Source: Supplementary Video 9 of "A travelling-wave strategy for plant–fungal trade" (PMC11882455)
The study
The authors grow arbuscular mycorrhizal fungi in Petri plates, usually with carrot root organ cultures, image the network of hyphae (tubes without internal cross-walls) over time, and film the inside of individual hyphae at high magnification.

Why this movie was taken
It is the host-free condition. Rhizophagus irregularis (strain A5 according to the matching figure legend) was grown from spores without any root, with myristate (0.5 mM myristic acid in the medium) as carbon source, on cellophane-covered medium. Single panel, label-free bright-field, ×100 objective, so there is no dye or fluorescent marker: contrast comes from any organelle or other object in the cytoplasm. The frames show a branching hypha; which end leads to the growing tip is not marked. The printed clock runs from 0.00 to 29.90 s. Scale bar 10 µm.

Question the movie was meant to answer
Without a host root, does the material inside the hyphae move, and if so, where, in which direction or directions, and how steadily over time?

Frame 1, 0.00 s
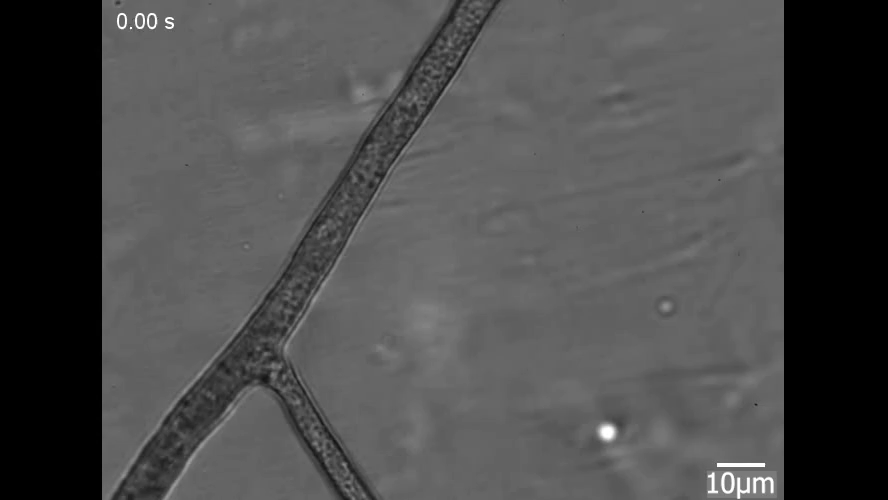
This is one living compartment of *Rhizophagus irregularis*: a thick hypha, roughly 8-9 µm across, that continues past a junction with a thinner arm of about 5 µm. Hyphae of this fungus lack regular cross-walls, so nuclei, mitochondria, lipid droplets and vacuoles share a common cytoplasm and can travel long distances through it. In symbiotic networks, root-derived carbon (lipid and sugar) moves out toward growing tips while phosphorus returns to the root, and streaming is often bidirectional within a single tube. Cytoskeletal motors and pressure-driven bulk flow are both plausible drivers.

Here there is no root to supply carbon or receive phosphorus. The fungus has spore reserves and myristate, a fatty acid it can use as carbon and energy source; in earlier work it was taken up mainly by finely branched absorbing hyphae and passed on through thick runner hyphae [PMC8755765]. A hypha as thick as this could be such a conduit. The test is whether transport needs a host, or whether the fungus's own growth and internal machinery sustain it.

At the start the hypha looks intact and well filled: fine granules pack all three arms and continue through the junction, with no septum or large empty stretch in view. That suggests functional cytoplasm with an open path between arms. The granules cannot be identified without labels, and a single frame cannot show whether they move, so direction and speed remain open.

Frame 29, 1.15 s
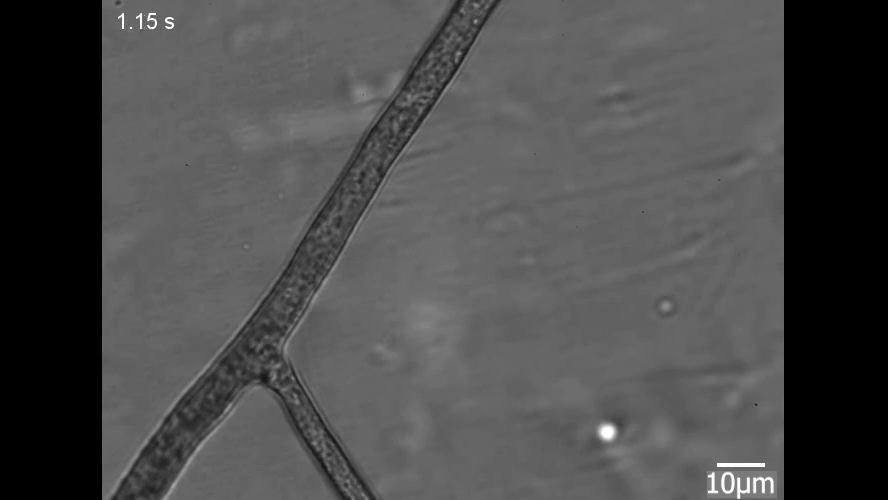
The cytoplasm is already streaming without a host root, and its direction differs between arms. Above the junction, granules in the thick hypha run away from it at about 1-3 µm/s. Beyond the junction two kinds of traffic share the tube: fine grains run toward the junction at about 3-5 µm/s, past darker clumps that drift slowly the other way. The thin arm's granules creep toward the junction at about 0.5 µm/s. The walls keep their position, which argues against stage drift, and organelles this size would probably diffuse only a fraction of a micrometre per second in crowded cytoplasm, so active transport or bulk flow is more likely.

Opposing movement in one tube is hard to explain by a single pressure gradient, so motors are probably at work on at least part of the cargo. At the junction, a dark cluster in the crotch and a few pale bodies at the mouth of the thin arm stay nearly in place while material around them rearranges. They may be anchored to the cortex or held by a vacuole, or sit in a slow corner of the flow.

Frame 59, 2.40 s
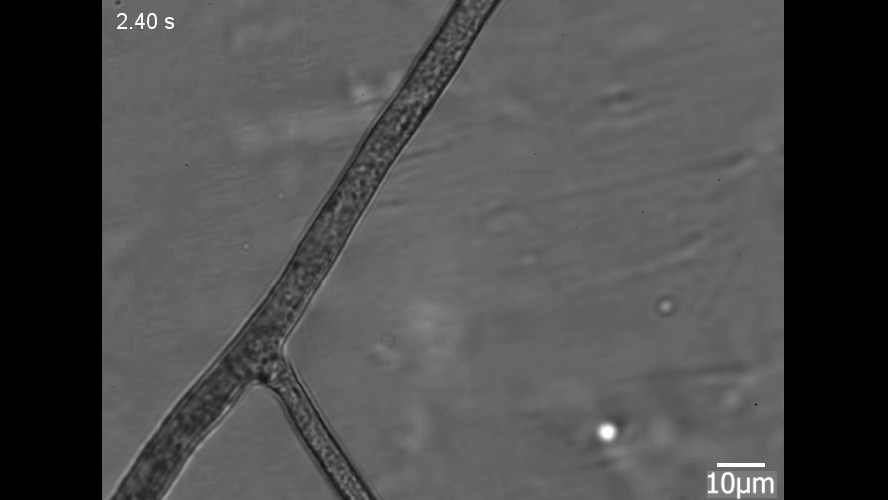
The shared cytoplasm keeps streaming with the same pattern. Above the junction, granules still run away from it, on average at about 1 µm/s and the quicker ones near 3 µm/s. Beyond the junction the opposing traffic now nearly cancels: fine grains still run toward the junction while darker clumps drift outward, so the average there is close to zero although the contents are busy. A low average therefore does not mean that organelles are still. The thin arm keeps moving toward the junction at about 0.7 µm/s, which should deliver its contents to the thick hypha, although no organelle is followed across the mouth.

The dark cluster in the crotch has now stayed put for the whole 2.4 s, which strengthens the case that it is tethered to the cortex or sheltered from the flow. The pale bodies at the mouth of the thin arm are less fixed: their arrangement changes and the brightest of them fade or move out of focus. Nothing here separates fuel from myristate from fuel from spore reserves.

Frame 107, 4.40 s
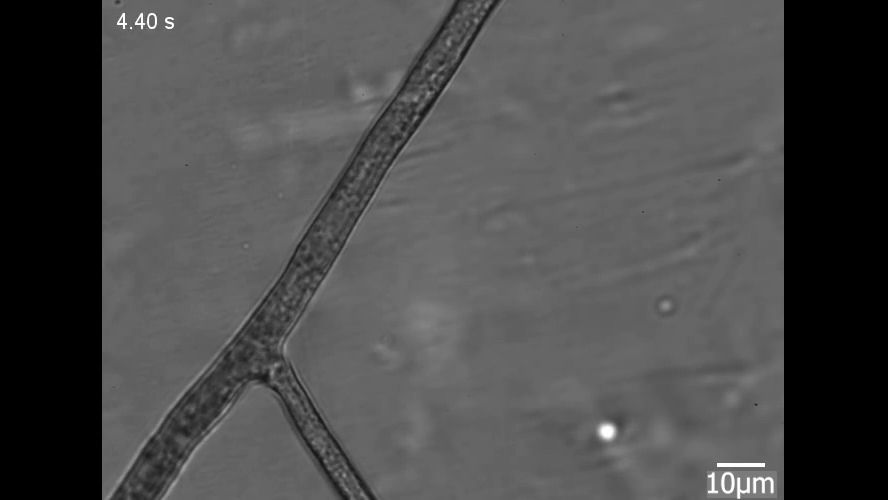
The hypha keeps streaming, but the outward stream above the junction is weakening. Its average falls from about 1 to 0.5 µm/s by 4.40 s, and a growing share of granules there now runs back toward the junction, so opposing traffic is visible above the junction too. Beyond the junction, opposing grains still pass one another, with the balance shifting slightly outward. The thin arm keeps moving toward the junction at about 0.7 µm/s. The cytoplasm is unevenly loaded: smoother, granule-poor stretches alternate with denser ones, and their positions change.

The junction remains the slow spot. Pale bodies persist at the thin arm's mouth, brightening and dimming in place, so the earlier fading was probably a change of focus or orientation rather than departure. The dark cluster in the crotch also stays, though it looks less dense by 4.40 s, suggesting loosely held organelles that can rearrange or exchange with the stream rather than a rigidly anchored mass.

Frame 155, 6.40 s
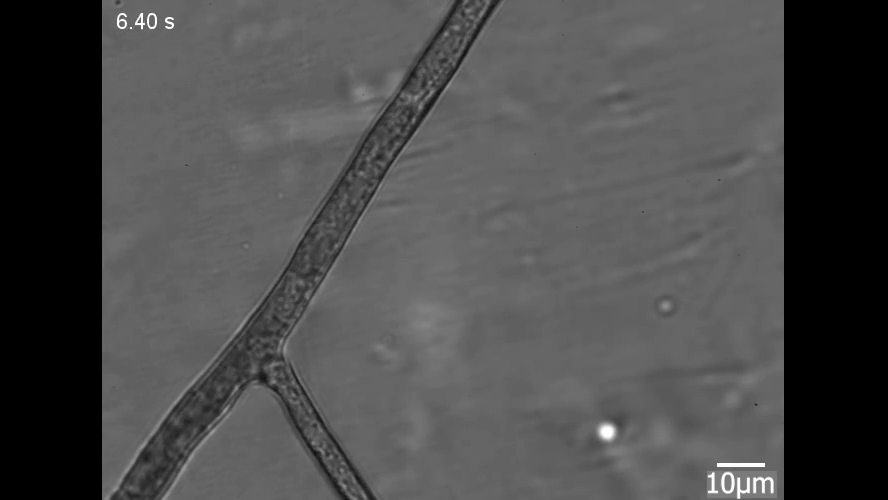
The stream above the junction reverses its net direction. Outward movement fades to balance at about 5.4 s, and by 6.40 s slightly more granules run toward the junction than away, while individual granules keep moving both ways at about 1-3 µm/s. Along the wall on the thin arm's side, traffic toward the junction already dominates; on the opposite side both directions remain mixed. Opposing streams are therefore partly sorted into lanes. Beyond the junction, the net stream strengthens outward to about 1 µm/s, so the thick hypha's contents are turning to pass through the junction into its far part. The thin arm still delivers toward the junction at about 0.5 µm/s.

In the crotch, the dark cluster is compact and dark again, so its earlier thinning was not lasting loss. Its contents probably shift within a sheltered or tethered pocket. The pale bodies beside it have dimmed, which could mean movement or a change of focus.

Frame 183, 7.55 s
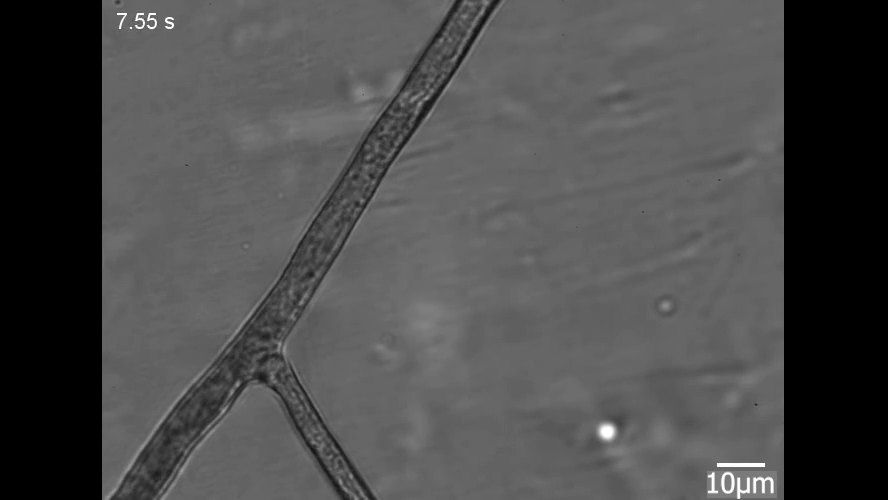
The reversed stream builds up through the whole thick hypha. Above the junction, the net movement is now toward it and rises to about 1 µm/s by 7.55 s; beyond the junction the contents speed outward at 1-2 µm/s; and the thin arm's delivery doubles to about 1.4 µm/s. All three arms thus change pace together, as expected if part of the movement is bulk flow through connected tubes. Granules still running against it above the junction mean bulk flow is not the whole story.

As the flow turns, the wall's edge on the thin arm's side darkens and a pale strip appears beside it, on both sides of the junction. Features in the medium do not blur, so the tube itself may have shifted slightly in depth, and part of this strip is probably optical. Small pale bodies along the wall just before the junction do change more slowly than nearby granules and may belong to a slower layer. The crotch cluster stays in place but loosens by 7.55 s.

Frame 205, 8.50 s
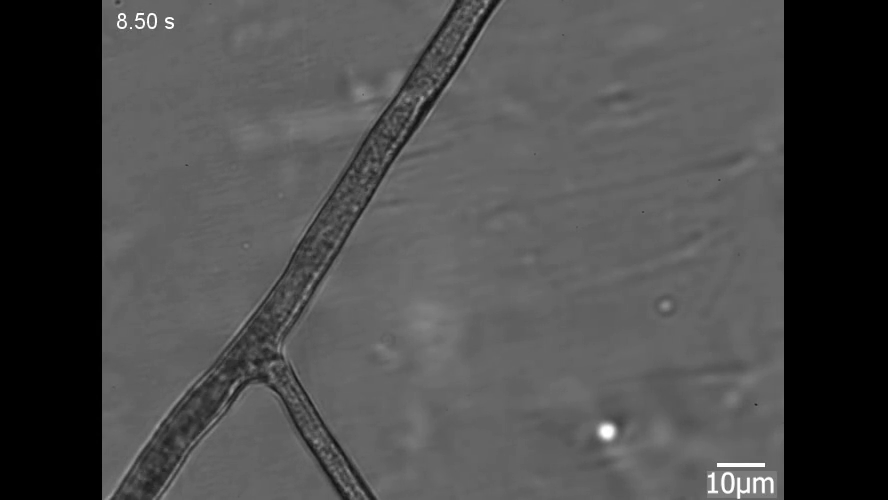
The fungus now streams strongly in one net direction without its host: toward the junction from above at about 1.6 µm/s, on outward beyond it at about 2 µm/s, and in from the thin arm at more than 1 µm/s. Both supplying arms therefore feed the far part of the thick hypha. The opposing stream survives along the side of the hypha away from the thin arm, where grains still run both ways, while beside the near wall almost all go toward the junction.

At the junction, the compact dark cluster loosens and pales, though some dark material remains in the crotch, while dark material forms an irregular band across the mouth of the thin arm. This weakens the idea of a lasting tethered pocket: the organelles there are probably only loosely held and can be pulled back into circulation as the flow strengthens, although a focus shift could exaggerate the change. Just before the junction, the pale bodies along the wall form a longer row, part optical edge and part slow organelles, beside the mobile core.

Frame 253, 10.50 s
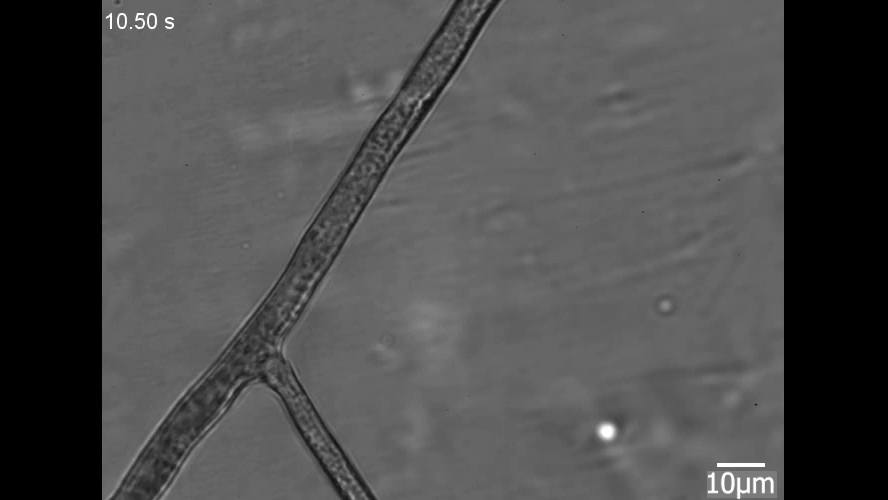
The net stream holds its direction through 10.50 s: toward the junction above it at about 1.5 µm/s, outward beyond it at about 1-2 µm/s, with the thin arm delivering more slowly, at about 0.7 µm/s. Opposing traffic is clearest beyond the junction at about 9-10 s, where nearly a quarter of the moving granules run back toward the junction, some at about 3 µm/s, past the outward stream. Bulk flow alone would not produce this, so motors probably carry the counter-stream. The cargo above the junction is patchy, with coarse dark granules in two stretches and a smoother one between, which suggests that organelles travel in loose groups.

At the thin arm's mouth, the dark band breaks up by 10.50 s and leaves a paler patch, so it was a temporary gathering. In the row beside the nearby wall, one bead about 12-13 µm above the junction hardly moves from about 9 s while grains stream past it, which supports a slow or tethered layer there.

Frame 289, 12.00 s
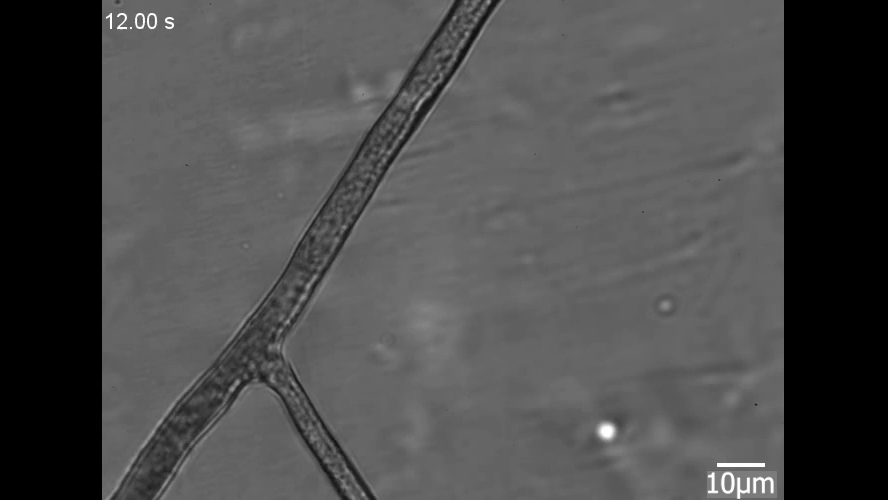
The host-free stream accelerates. Above the junction, the net movement toward it reaches about 2 µm/s, with many granules at about 4 µm/s; beyond the junction the outward stream averages nearly 3 µm/s and its quickest granules reach about 6 µm/s; and the thin arm's delivery rises above 1 µm/s. The three arms speed up together, so a shared driving force such as a pressure difference probably adds to local motor transport. A minority of granules still runs against the net stream on the side of the thick hypha away from the thin arm.

At the mouth of the thin arm, the pale patch breaks into finer dark and pale granules by 12.00 s, as expected if that corner is being flushed. The steady delivery along the thin arm implies that its contents enter the junction, though no single organelle is followed across. In the row along the nearby wall a slow bead still holds its place while the stream beside it passes, again consistent with a slow or tethered layer.

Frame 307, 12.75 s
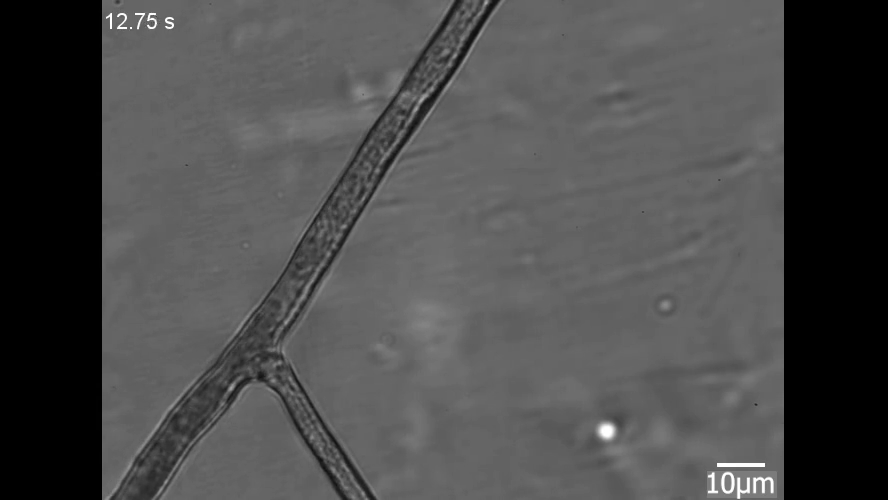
The stream is at its strongest so far. Above the junction, granules move toward it at about 2.4 µm/s on average; beyond it, nearly all the visible cargo runs outward at about 3.5 µm/s, with the quickest near 6 µm/s; and the thin arm delivers at about 1.6 µm/s. The outflow beyond the junction roughly matches the sum of the two inflows once the thin arm's smaller cross-section is allowed for, as expected if the thin arm's contents really do join the thick hypha. Just above the junction, granular cytoplasm gives way to a smoother, granule-poor stretch by about 12.5 s.

The thin arm's granules become drawn into fine lines along its axis by 12.75 s. They may be lined up on cytoskeletal tracks or blurred by their faster movement. The pale row along the nearby wall loses its separate beads and becomes an almost continuous line, so much of it is probably the wall's bright optical edge rather than organelles.

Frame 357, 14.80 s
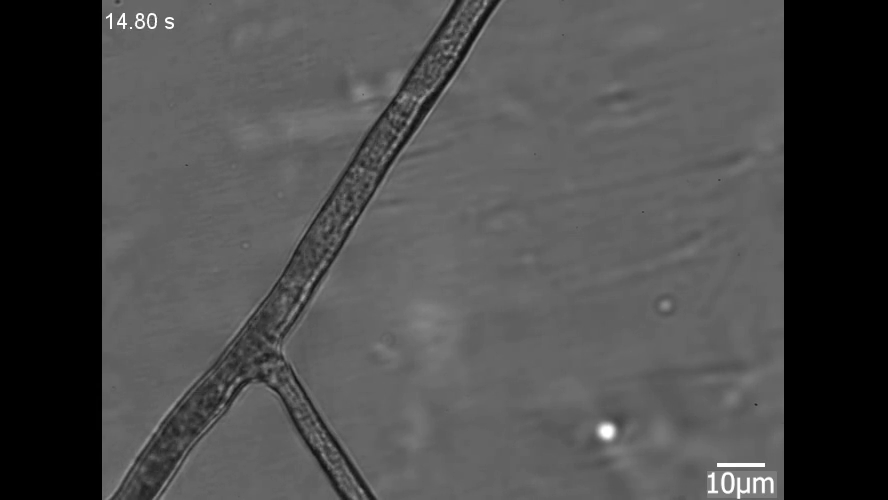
The fungus keeps a strong one-way net stream through 14.80 s, about half the recording: toward the junction from above at about 2.3 µm/s and outward beyond it at about 3 µm/s, easing after 14 s. The thin arm slows to about 0.6 µm/s by the end, so it does not simply keep pace with the thick hypha. On the side away from the thin arm, a counter-stream still runs away from the junction. Mixed cargo passes: the stretch just beyond the junction becomes coarsely granular within about 0.3 s, and the granule-poor stretch above it fills, pales again near 14.5 s, then regains granules. Patches this brief fit unevenly loaded cytoplasm carried through.

The thin arm's lined-up granules break into separate grains and later partly line up again, so that alignment is transient. The row beside the nearby wall also looks beaded again by about 13.8 s, so it probably combines the wall's optical edge with some slow organelles. Pale bodies at the thin arm's mouth persist while their arrangement changes, consistent with slow local mixing beside the faster core.

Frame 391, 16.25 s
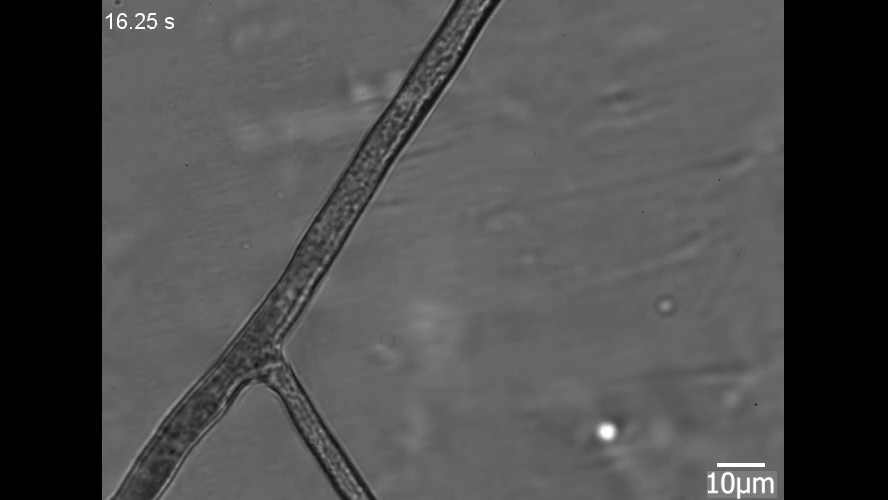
The stream keeps its direction but is slowing. Net movement toward the junction above it falls from about 2 to little over 1 µm/s, the outward stream beyond it falls to about 1.6 µm/s, and the thin arm delivers at about 0.6 µm/s. The driving force is therefore not constant on a scale of seconds. Beyond the junction, the evenly coarse cargo in the thick hypha becomes patchier by 16.25 s, with dark clumps separated by paler cytoplasm, again suggesting unevenly loaded cytoplasm passing through.

The slow corner behaves differently. Pale material at the mouth of the thin arm lines up into a short bar across the opening by about 15.3-15.5 s and holds that position to 16.25 s while granules on both sides rearrange. It is probably an elongated vacuole or a row of organelles lingering beside the faster core. A partial cross-wall or a fold in the wall, brought into focus, is also possible. Material still moves slowly down the thin arm toward the bar, so if it obstructs the mouth it does not yet close it completely.

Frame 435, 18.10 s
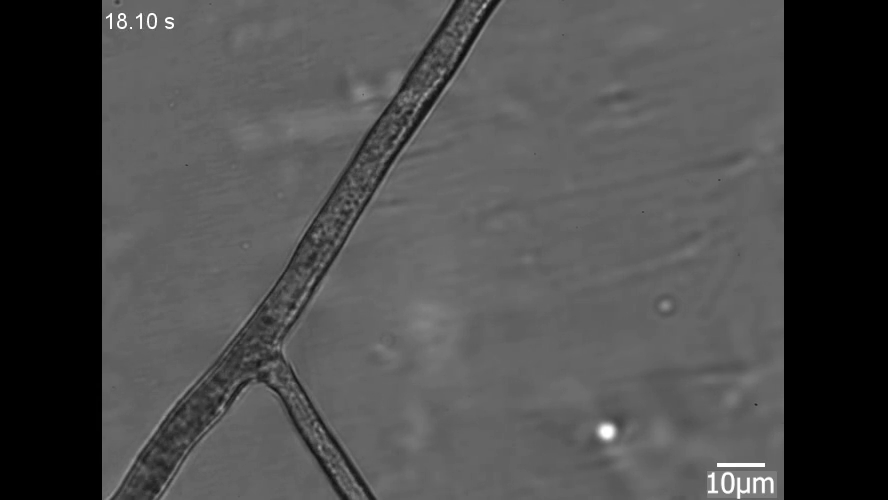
The host-free stream runs down. Above the junction, the net movement toward it falls below 1 µm/s, the outward stream beyond it drops from about 1.5 to about 0.5 µm/s, and in the thin arm single granules hold their places from about 17.25 s: that arm has practically stopped. Transport here is thus intermittent, and one arm can stall while the others still move. Just above the junction, a dark body drifts about 1.5 µm toward it between about 17.0 and 18.1 s, carried slowly with the fading stream, while a smoother stretch fills with dark granules and pales again.

The pale bar across the thin arm's mouth tilts, widens and breaks into smaller pale bodies by 18.10 s. That makes a cross-wall unlikely and favours a deformable vacuole or a temporary row of organelles, although focus may contribute. The thin arm's stall follows the bar's appearance, but the thick hypha is slowing too, so a blocked mouth is not needed to explain it.

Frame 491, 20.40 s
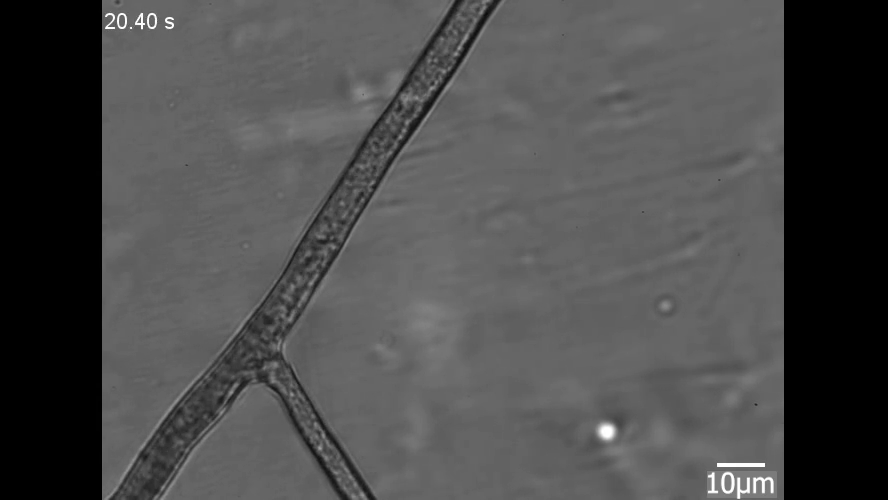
The thick hypha reverses its stream, on both sides of the junction at once. Movement toward the junction from above and outward beyond it both die away and turn at about 19 s; by 20.40 s the contents beyond the junction flow back toward it at about 1 µm/s and those above it move away at about 0.6 µm/s. Turning together within a fraction of a second points to a bulk flow through the joined tubes, set by pressure differences somewhere outside the field. Some granules still run against it. Meanwhile the thin arm stays practically still, its granules holding their places until past 20 s.

Just above the junction, a compact dark body holds its place to within about 0.5 µm from 18.5 to 20.4 s. It stops as the net stream turns, so a slack current explains much of the hold, though finer grains passing it suggest that it is also slowed by the cortex or the wall.

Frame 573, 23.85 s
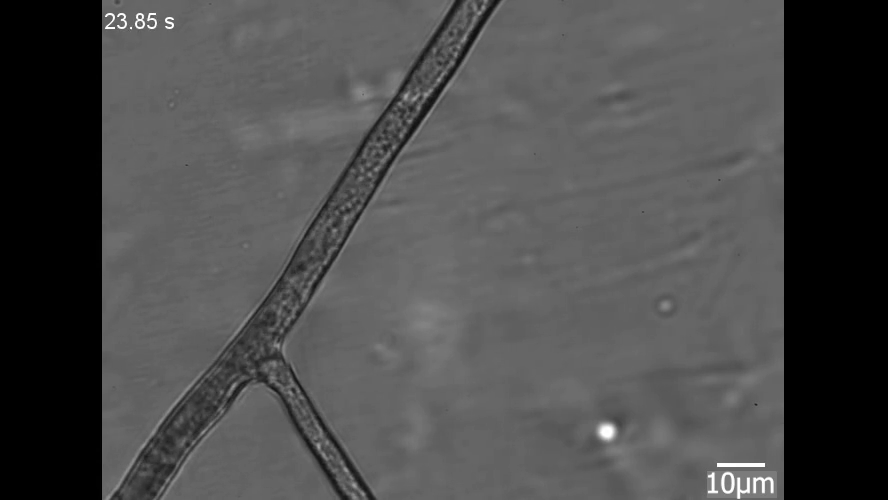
The reversed stream runs for several seconds and then turns back. Until about 23.5 s, contents beyond the junction flow toward it at about 1 µm/s, the quicker ones near 3 µm/s, and pass on up the thick hypha, away from the junction, at 0.6-0.9 µm/s. Both parts then turn again together at about 23.5 s. The thin arm, nearly stalled at first, stirs only in places and then starts to deliver toward the junction again from about 23 s. Opposing traffic continues above the junction, where some granules still run toward it at 1.5-2 µm/s.

The dark body just above the junction shifts roughly 1.5 µm away from it by about 23.5 s, following the stream but far more slowly, so it is loosely held or in slow fluid rather than firmly tethered. At the thin arm's mouth, pale material persists and gathers into a compact patch, with a dark curved edge facing the thick hypha by 23.85 s. A deformable vacuole lodged beside the stream would fit, but organelles packed together or a focus change could look similar.

